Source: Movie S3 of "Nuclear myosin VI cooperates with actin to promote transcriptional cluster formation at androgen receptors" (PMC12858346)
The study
The authors ask whether the motor protein myosin VI takes part, with nuclear actin, in signalling by the androgen receptor (AR), a transcription factor activated by the hormone dihydrotestosterone (DHT).

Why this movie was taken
It follows three proteins together in the nucleus of a living cell. An NIH3T3 mouse fibroblast was co-transfected with AR-GFP (shown red), Halo-myosin VI labelled with a far-red HaloTag dye (cyan), and a nuclear actin chromobody-mCherry, which reports nuclear actin (yellow). The cell was deprived of hormone for 24 h, then given 10 nM DHT for 16 h before filming. Imaging is structured illumination microscopy in fast burst mode. The file opens on an overview (scale bar 2 µm) and ends on a magnified region (scale bar 0.2 µm). The printed clock is in seconds, from 0.000 to 16.936. Movies 2 and 3 share a caption, so which magnified region this is remains unsure. No untreated cell is shown.

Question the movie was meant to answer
In a DHT-treated cell, how are the AR, myosin VI and actin signals arranged in the nucleus, and how do their positions relative to one another change, if at all, over seconds?

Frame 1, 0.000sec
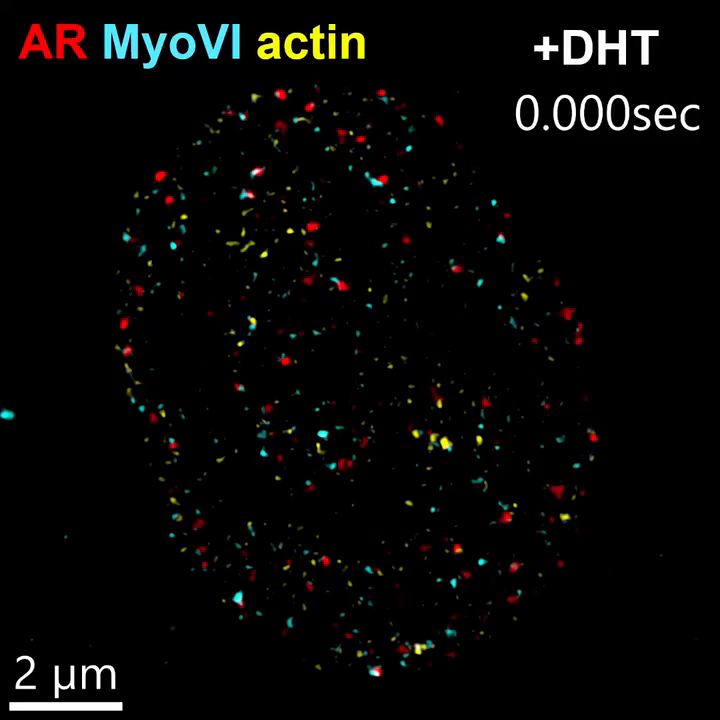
This fibroblast nucleus holds a hormone-activated androgen receptor alongside a motor and actin, and the question is whether the three work as a unit. From other work, AR without hormone stays largely cytoplasmic with chaperones; DHT sends it into the nucleus, where it binds DNA and gathers into foci (PMC11506798). Myosin VI, an actin motor that walks toward filament minus ends, anchors RNA polymerase II in clusters (PMC8924246), and earlier reports describe its direct interaction with AR (cited in PMC5707354). It could therefore tether AR complexes, with or without actin.

After 16 h of DHT, AR is concentrated in discrete nuclear foci. Almost no signal lies outside the nucleus, but that is equally true of myosin VI, which is normally abundant in cytoplasm, so this view does not test nuclear import. Myosin VI and actin form smaller puncta across the same nucleoplasm, and actin also makes a few short strands and a local cluster. All three are sparse in several rounded territories, probably nucleoli. About 29% of AR foci have myosin VI within roughly 0.13 µm, against about 8% expected from shifted positions, so this pairing is not just crowding. Actin lies that close to about 12% against 6%, too few foci to be sure. Without an untreated cell, none of this can be attributed to DHT.

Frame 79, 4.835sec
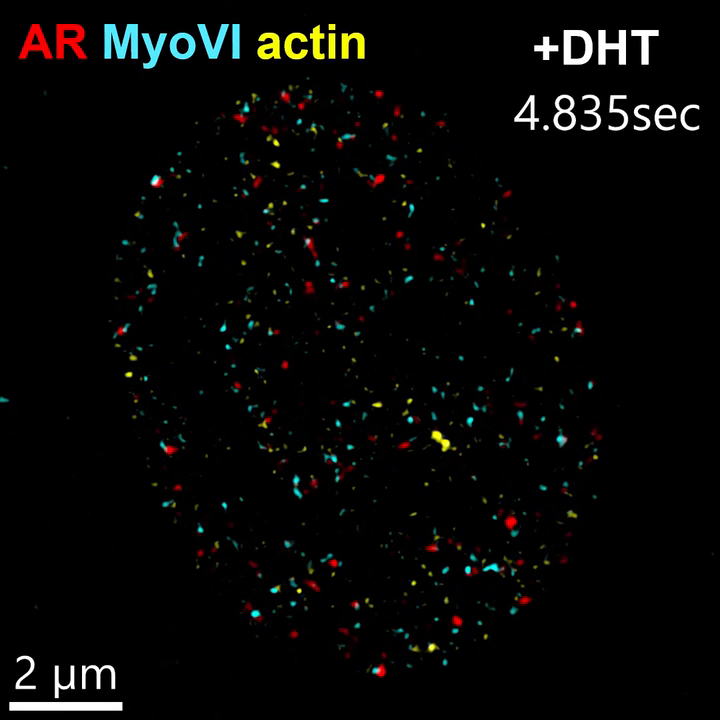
AR and myosin VI meet and part within seconds while several AR foci stay near the same sites, which suggests exchange at anchored sites rather than a fixed complex. Near the upper-left nuclear edge, an AR focus that began alone gains an overlapping myosin VI signal by about 2.3 s and still has it now, and at the lower tip the pair persists throughout. Elsewhere contact is less steady. A central-upper AR focus loses its adjoining myosin VI by about 1.9 s, fades itself, and both are back by 3.5 s. A lower focus, where AR first became strong at about 1.5 s, overlapped myosin VI at 2.3–3.1 s and is now separate from it. No AR focus is seen to make a sustained directed run, so the motor is probably acting as a transient tether, if it acts here at all.

Actin reorganises differently: neighbouring puncta gather into one compact, elongated body by about 3 s, now two-lobed, with little AR on it but with myosin VI touching it in several frames. This could be bundling or clustering. Weak puncta may also flicker through focal drift or reconstruction noise.

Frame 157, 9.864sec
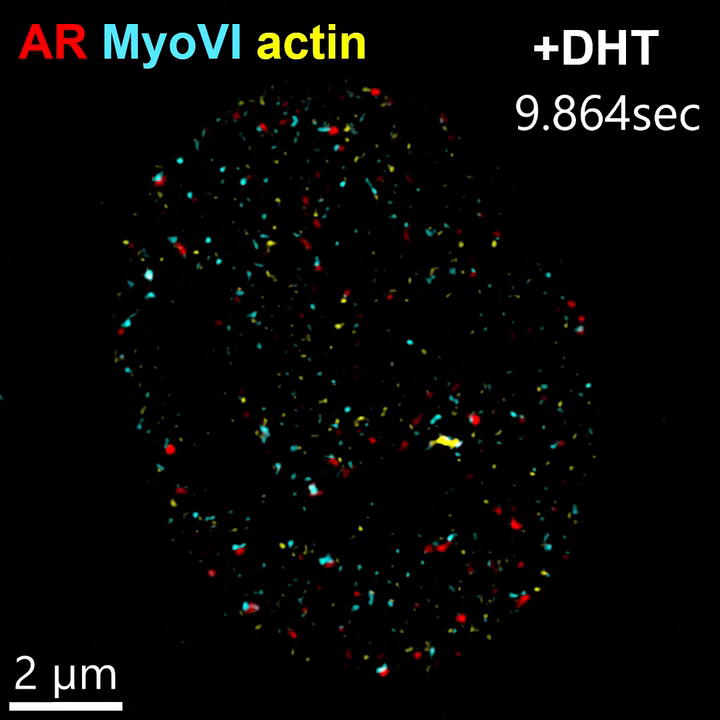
Some AR sites keep their places while myosin VI on them thickens and thins, and others lose it and regain it, so contacts range from long-lasting to brief. The upper-left AR focus keeps some myosin VI overlap throughout, thinning at about 5.4–6.6 s, strong again near 7.3 s and down to a trace at 8.9 s. The lower-tip AR focus also never loses its partner. Such contacts outlast the visits seen elsewhere, and they vary in amount more than in presence. A lower AR focus is spanned by myosin VI from about 5.3 to 6.6 s, has little by 7.4 s, then moves slightly and carries a new patch from about 8.4 to 9.5 s. Changing focus could mimic some of this.

The actin body outlasts many of these contacts. It frays near 6.6 s, with myosin VI on it, then becomes compact and lies flat along a signal-poor, probably nucleolar territory. Myosin VI touches its flank or ends in several frames, whereas AR stays mostly beside it. This is probably a bundled or clustered actin assembly that myosin VI can contact, with no sign of it carrying AR. Short actin strands return beside it at 7.4–8.1 s, so their earlier loss was not lasting.

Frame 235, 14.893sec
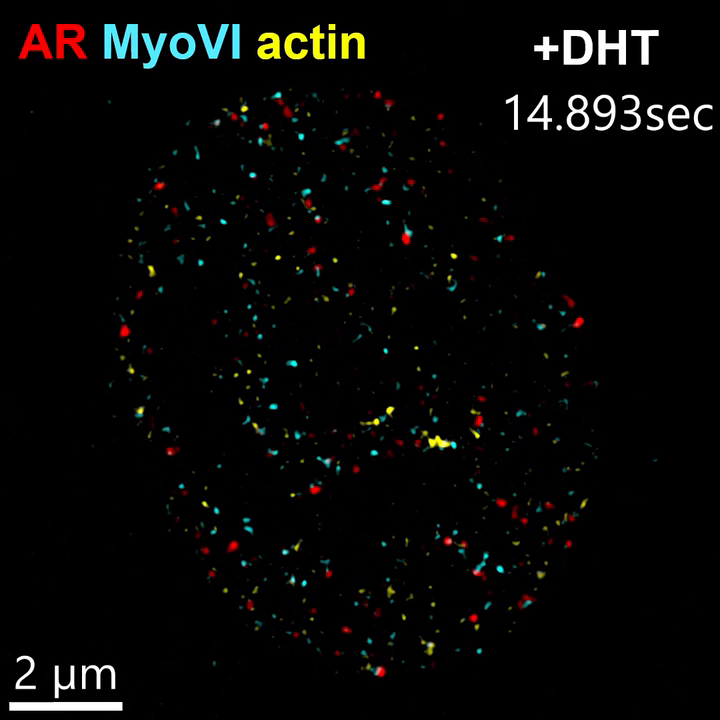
AR sites fill and empty within seconds even where their positions hold, so the receptor is probably exchanging at chromatin sites as well as its partners. An interior AR focus in the upper right half is weak at 9.9 s, briefly overlaps myosin VI at 10.6 s, then strengthens alone to 14.1 s before gaining myosin VI again at 14.9 s. At the right nuclear edge, myosin VI overlaps AR until 11.6 s; AR is then stronger and alone until a myosin VI rod docks on it at 14.5–14.7 s. Myosin VI contact could precede receptor gathering, but two sites cannot establish an order, and focal drift could change AR brightness. The upper-left AR focus has lost nearly all its myosin VI. The lower tip almost loses its partner at 13.9–14.3 s and has a clear overlap again by 14.7 s. A lower AR focus nearly empties at about 11.2 s and strengthens again about 0.2 µm away, so not every site holds position.

The actin body stays put while changing shape, with myosin VI again at its flank or end and AR mostly elsewhere. By 14.1 s a separate short actin strand lies nearby and persists to 14.9 s, suggesting local actin assembly or clustering without AR recruitment.

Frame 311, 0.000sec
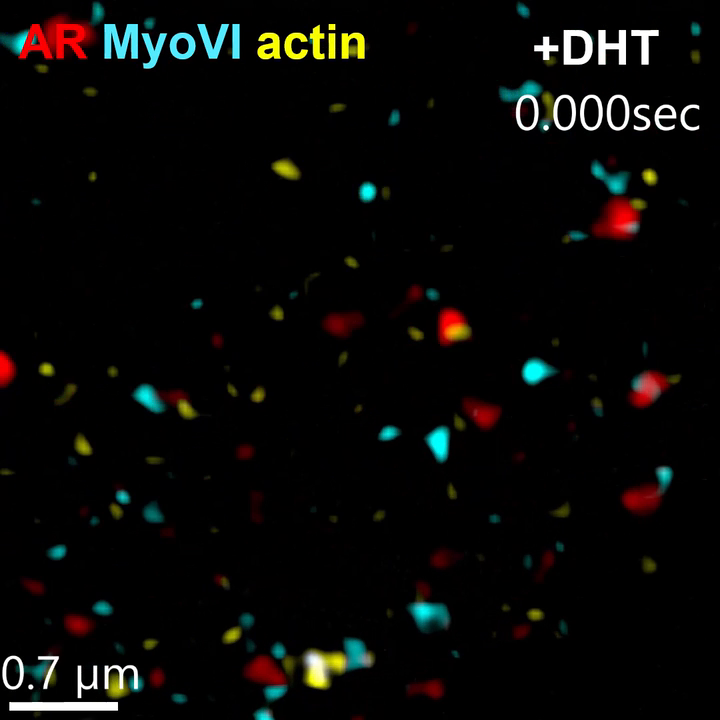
By the end of the overview, AR and myosin VI have met more often than chance would bring them, while AR and actin hardly have. On average about a third of AR foci had myosin VI within roughly 0.13 µm, against about 9% for shifted positions; for actin it was about 9% against 6%. AR foci were also steadier: about half were still in place after 2 s and a quarter after 10 s, whereas only about a quarter of myosin VI puncta remained after 2 s. The upper-left AR focus regained myosin VI by 15.7 s, and overlap at the lower tip strengthened until 16.8 s before shrinking. The interior upper-right AR focus still had myosin VI at 15.7 s but faded by 16.4 s. The actin body persisted, while the nearby strand, flanked by myosin VI at 15.7 s, was gone by 16.4 s.

The clock now restarts because the same recording is replayed, enlarged, over the lower nucleus. Neighbouring AR foci, some about 0.25 µm across, have different partners: one overlaps actin, one overlaps myosin VI, one has myosin VI at its rim, and others stand alone. Near the tip, actin and myosin VI overlap with AR alongside, probably a local three-protein neighbourhood. Overlap shows closeness, not binding.

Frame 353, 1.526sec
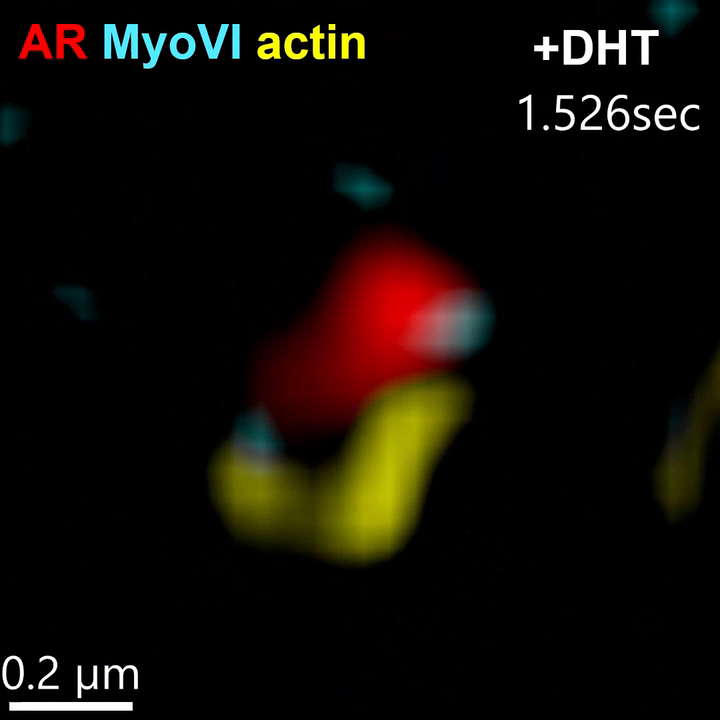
At this one site actin gathers beside myosin VI, the motor patch disappears, and only then does AR build up, so the three proteins share a neighbourhood but change partners within about 1.5 s. This is the lower AR focus of the overview, seen again. Faint actin and a small AR focus already touched the myosin VI patch at 0 s. By 0.57 s actin has condensed into a rod about 0.23 µm long beside it (lengths take the printed 0.2 µm bar as about 0.15 µm, because the enlargement from the overview is about 18-fold, more than the rounded bar labels imply). By 0.96 s the patch is shrinking, and by 1.15 s it is gone and actin curves through its place.

AR stays weak until 1.34 s, then rises about fourfold by 1.53 s as one elongated body where two faint foci had been, with actin along its edge and only small myosin VI remnants between AR and actin and on AR's flank. So abrupt a gain could be fast recruitment from the nucleoplasm, or a receptor site moving into focus. Myosin VI may help organise actin before AR builds up, but the order at one site is weak evidence. Actin does not always cluster without AR, as it did in the overview.

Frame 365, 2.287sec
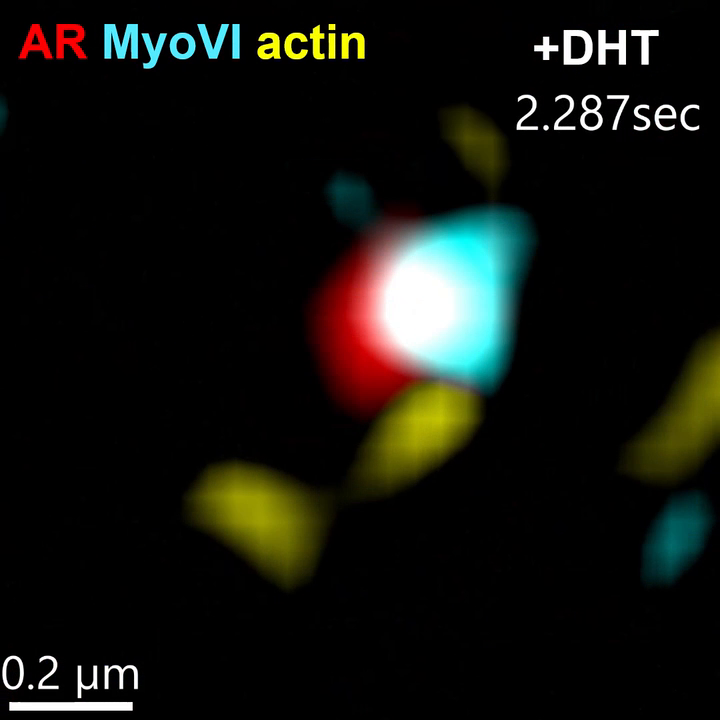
Myosin VI returns to the AR body and builds up on it, so its departure was brief: the remnant on AR's flank became the place where it gathered. That patch grows slowly to 1.9 s, then surges by 2.1 s, and by 2.29 s it is about 0.23 µm long and overlaps much of AR. The remnant between AR and actin is gone by 1.9 s. Free myosin VI is probably being captured and clustered here, since no large patch is seen travelling in, though arrival from another focal plane could look the same.

AR loses its extension along the actin and becomes a rounder body, most intense where it meets myosin VI. The curved actin separates into two pieces; one keeps its end against AR and myosin VI, while faint actin appears on the far side. This could be severing, turnover or motor-driven rearrangement. Here AR was already strong before myosin VI built up, which weakens my idea that myosin VI comes first.

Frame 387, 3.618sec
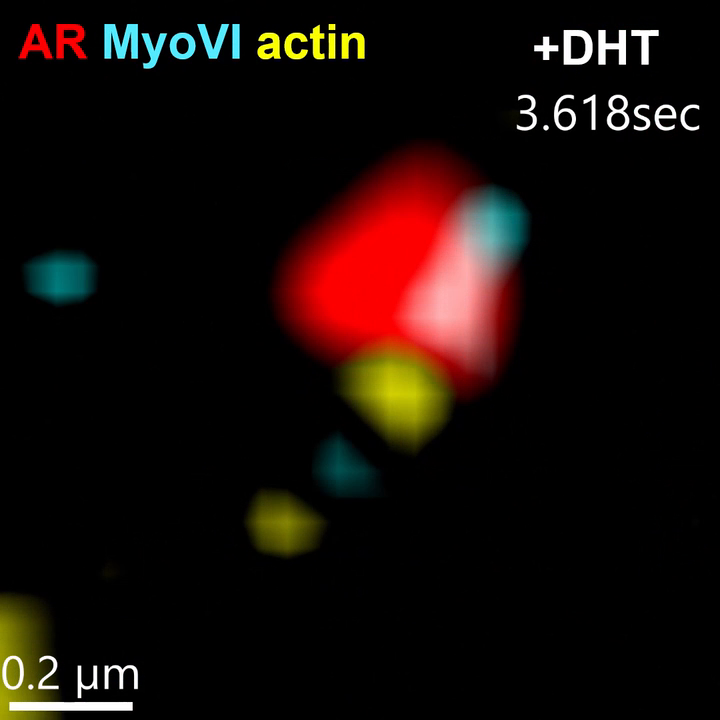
AR builds up while myosin VI is docked on it, then stays as most of the myosin VI leaves, so the motor may help gather receptor but is not needed to hold it over the next few tenths of a second. Between 2.5 and 3.2 s the AR body extends away from the myosin VI side and fills out to about 0.3 µm, probably by recruiting receptor from the nucleoplasm. Myosin VI narrows to a crescent, then loses about half its signal between 3.24 and 3.43 s, leaving a weak overlap and a spot on AR's flank. Because AR stays bright and still grows slightly, this looks more like release than whole-site focal drift.

Actin keeps one end against AR throughout. Its two pieces rejoin at 2.86 s and are apart again by 3.24 s, so the earlier gap was not lasting severing; a thin link may have remained below detection. The actin then shortens to a cap on AR and a small separate piece, with faint myosin VI appearing between them by 3.6 s, while the far-side actin disappears.

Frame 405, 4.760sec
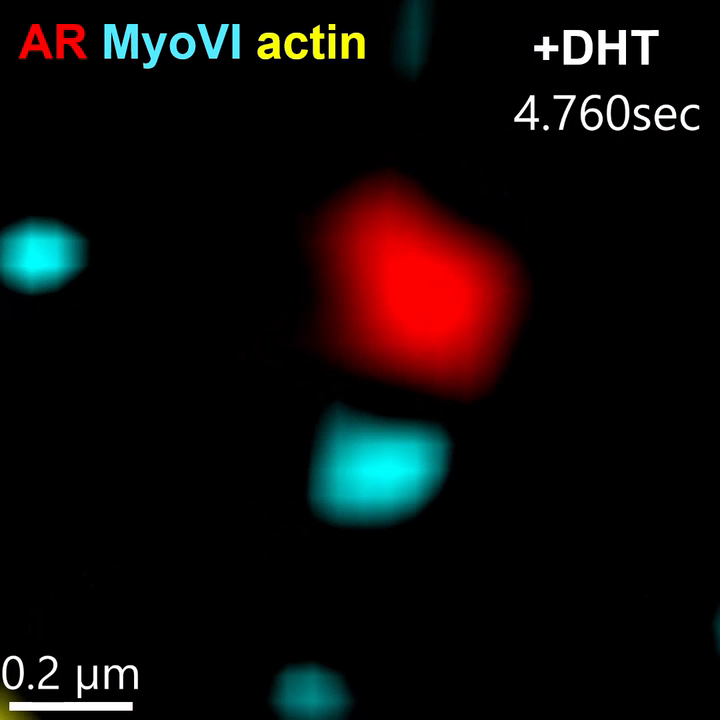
Myosin VI moves its main contact from the receptor to actin, and then actin is lost, leaving motor and receptor side by side without a visible bridge. The faint myosin VI beside the actin cap strengthens by 3.8 s and overlaps the cap at 4.2 s, while the myosin VI on AR fades and its flank spot is gone by 4.6 s. This is probably separate release and local capture, since no patch is seen crossing between them.

Actin drops sharply between 4.2 and 4.4 s and is undetectable at the site by 4.8 s. Disassembly or dispersal could explain this, but other actin in view dims too, so focal drift or bleaching may contribute. Myosin VI stays, so it does not need detectable actin to remain clustered.

AR keeps a bright core but loses its actin-side lobe after 4.4 s. Partners may therefore support its outer, exchanging pool more than its anchored core, though one sequence cannot show cause.

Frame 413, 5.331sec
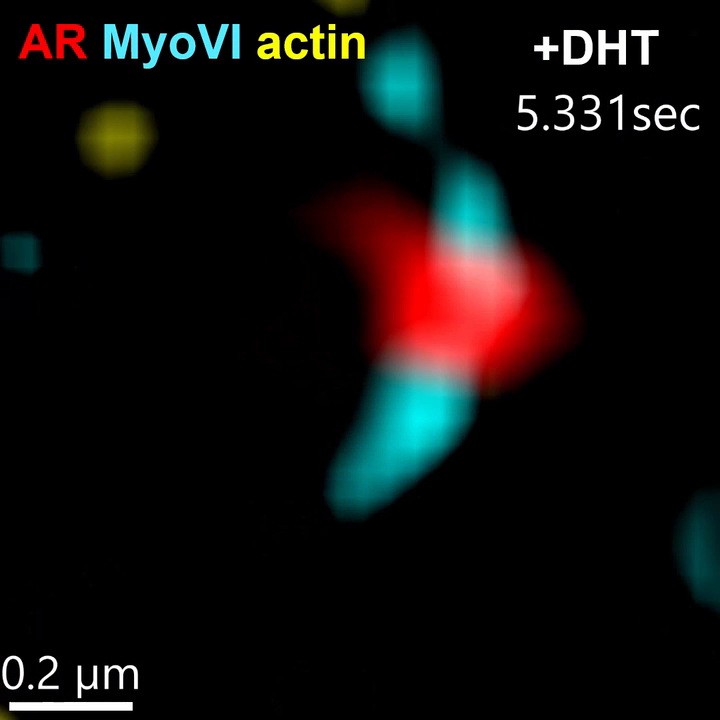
Myosin VI re-engages the receptor from two sides and then spans it, with no detectable actin along the contact. By 4.95 s a weak myosin VI spot has appeared on AR's far flank, while the larger patch is still separated from AR by a narrow gap. Little changes until 5.14 s; then by 5.33 s myosin VI forms a nearly continuous band about 0.45 µm long through AR, with another spot trailing beyond it. A band this long must contain many molecules, probably captured from the nucleoplasm and by extension of the existing patch, though myosin VI could also be passing above or below AR. From other work, myosin VI binds nuclear receptors through its cargo-binding tail (shown for the oestrogen receptor, PMC5707354), so contact would not require an actin track.

AR widens slightly beside the weak contact by 4.95 s, then loses much of its outer lobe on the other side as myosin VI surges, keeping a core around the band. Receptor is probably being redistributed or released. This weakens my suggestion that partners support the outer AR pool. Distant myosin VI spots change unevenly, so a simple whole-field focus shift is unlikely, but local movement in depth remains possible.

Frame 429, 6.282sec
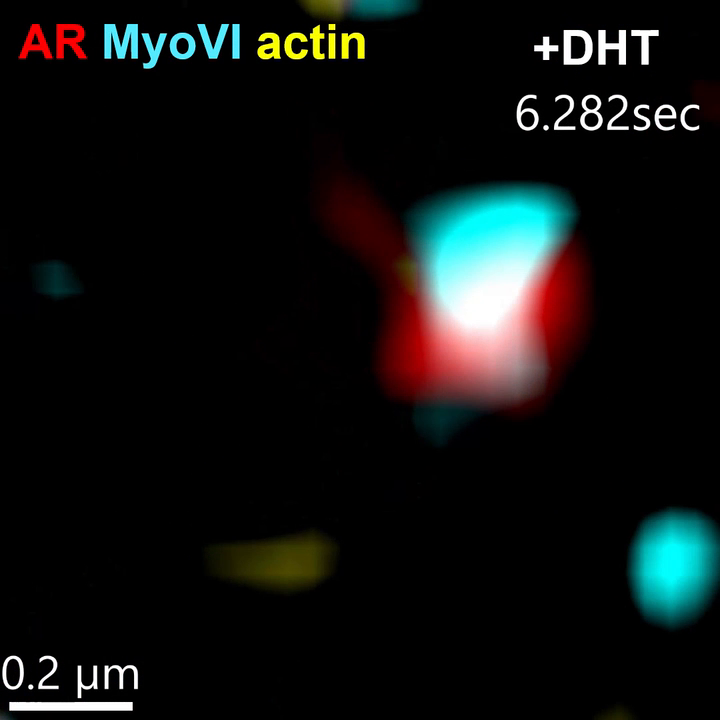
Myosin VI shifts its weight across the receptor: it builds up on the far flank, then leaves the side where it had been strongest. The far-flank patch brightens by 5.5 s and its trailing spot is gone by 5.7 s, perhaps absorbed. At 5.9 s myosin VI fills the AR core strongly end to end; by 6.3 s it is a broad far-side cap reaching into the core, with only a trace on the old side. Because both ends are strong midway, this looks more like capture at one end and release at the other than a motor walking across. Contact lasting about a second makes a chance pass above or below AR less likely, though a distant myosin VI patch also brightens, so focal drift may contribute.

AR keeps its core under the motor, but its outer arm dims from 5.7 to 5.9 s, again against partners supporting the outer pool. Actin returns only as weak specks at AR's edge and a separate strand, with no visible track through the contact.

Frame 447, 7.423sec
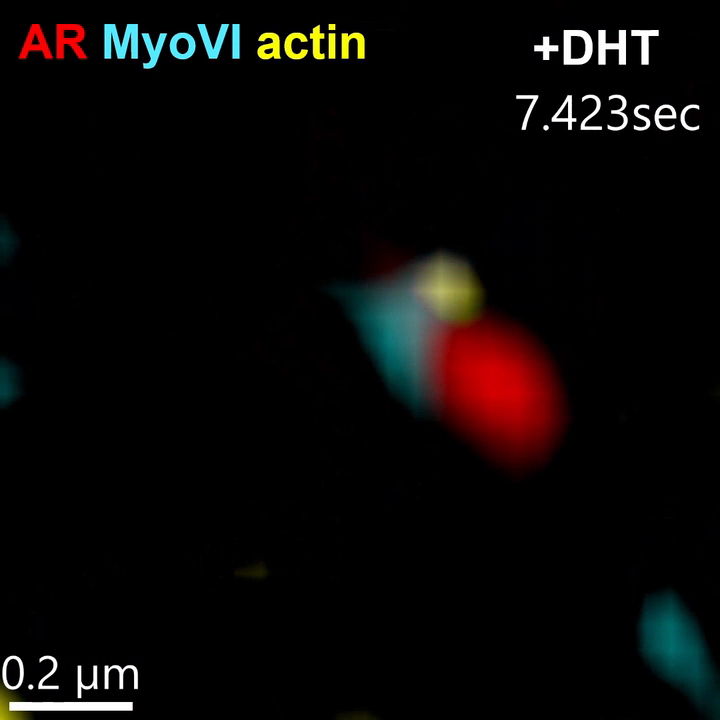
Myosin VI lets go of the receptor core, and actin gathers at the junction between them before the large motor patch disappears. Until 6.66 s myosin VI still covers much of AR, and a small patch regrows on the side it had largely left, so that release was incomplete. By 6.85 s the regrown patch is gone, the main patch has withdrawn to AR's edge, and an actin spot has appeared where the two meet. Its rapid appearance suggests local clustering or assembly, though arrival from another depth is possible. The spot settles to about 0.07 µm, close to what this imaging can resolve, so it cannot show whether it contains a filament.

AR dims as the motor withdraws, then strengthens by 7.04 s and compacts away from it, again showing that receptor can concentrate without myosin VI spread through it. A weaker myosin VI patch appears beside actin and AR by 7.23 s, before the large one vanishes by 7.42 s. Because AR and actin remain, dispersal is more likely than whole-site focal drift; the new patch is probably a separate capture.

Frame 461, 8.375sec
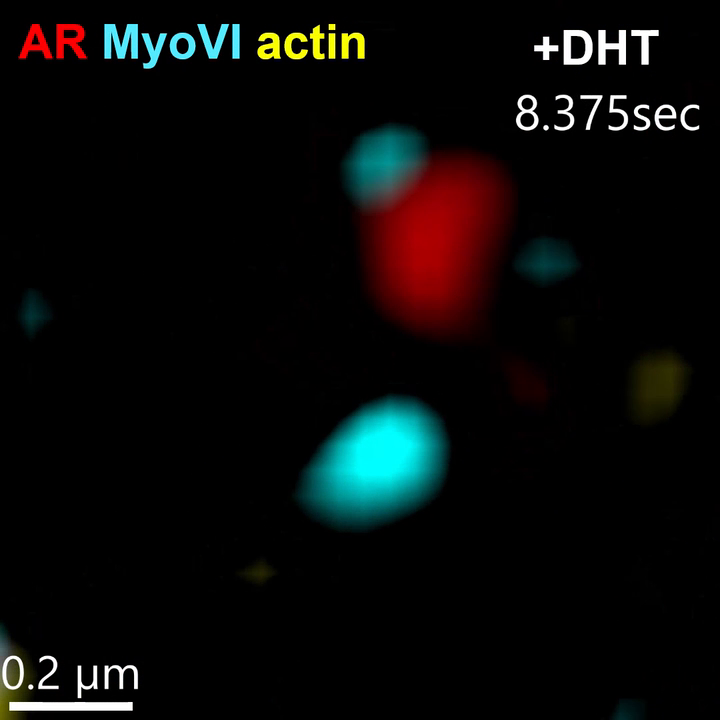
The receptor shifts its weight by about 0.18 µm, filling a neighbouring site and then emptying the old one, while myosin VI and actin briefly join the transition. By 7.6 s myosin VI extends past the actin spot, and a faint AR lobe grows beyond it. By 7.8 s AR runs through the junction where all three overlap. Myosin VI then retracts or disperses from this bridge, leaving a compact patch beside an AR body about 0.4 µm long, with actin at its middle.

Between 8.0 and 8.2 s AR loses its old end and the actin spot vanishes; AR then strengthens at the new end, where a separate myosin VI patch appears. This is probably exchange between nearby chromatin sites, though chromatin motion or depth drift could contribute. My picture of one fixed AR core no longer fits here.

The detached myosin VI patch grows and brightens without detectable AR or actin, so neither is needed to keep it clustered. Actin appearing farther away is probably separate clustering, since no transfer is seen.

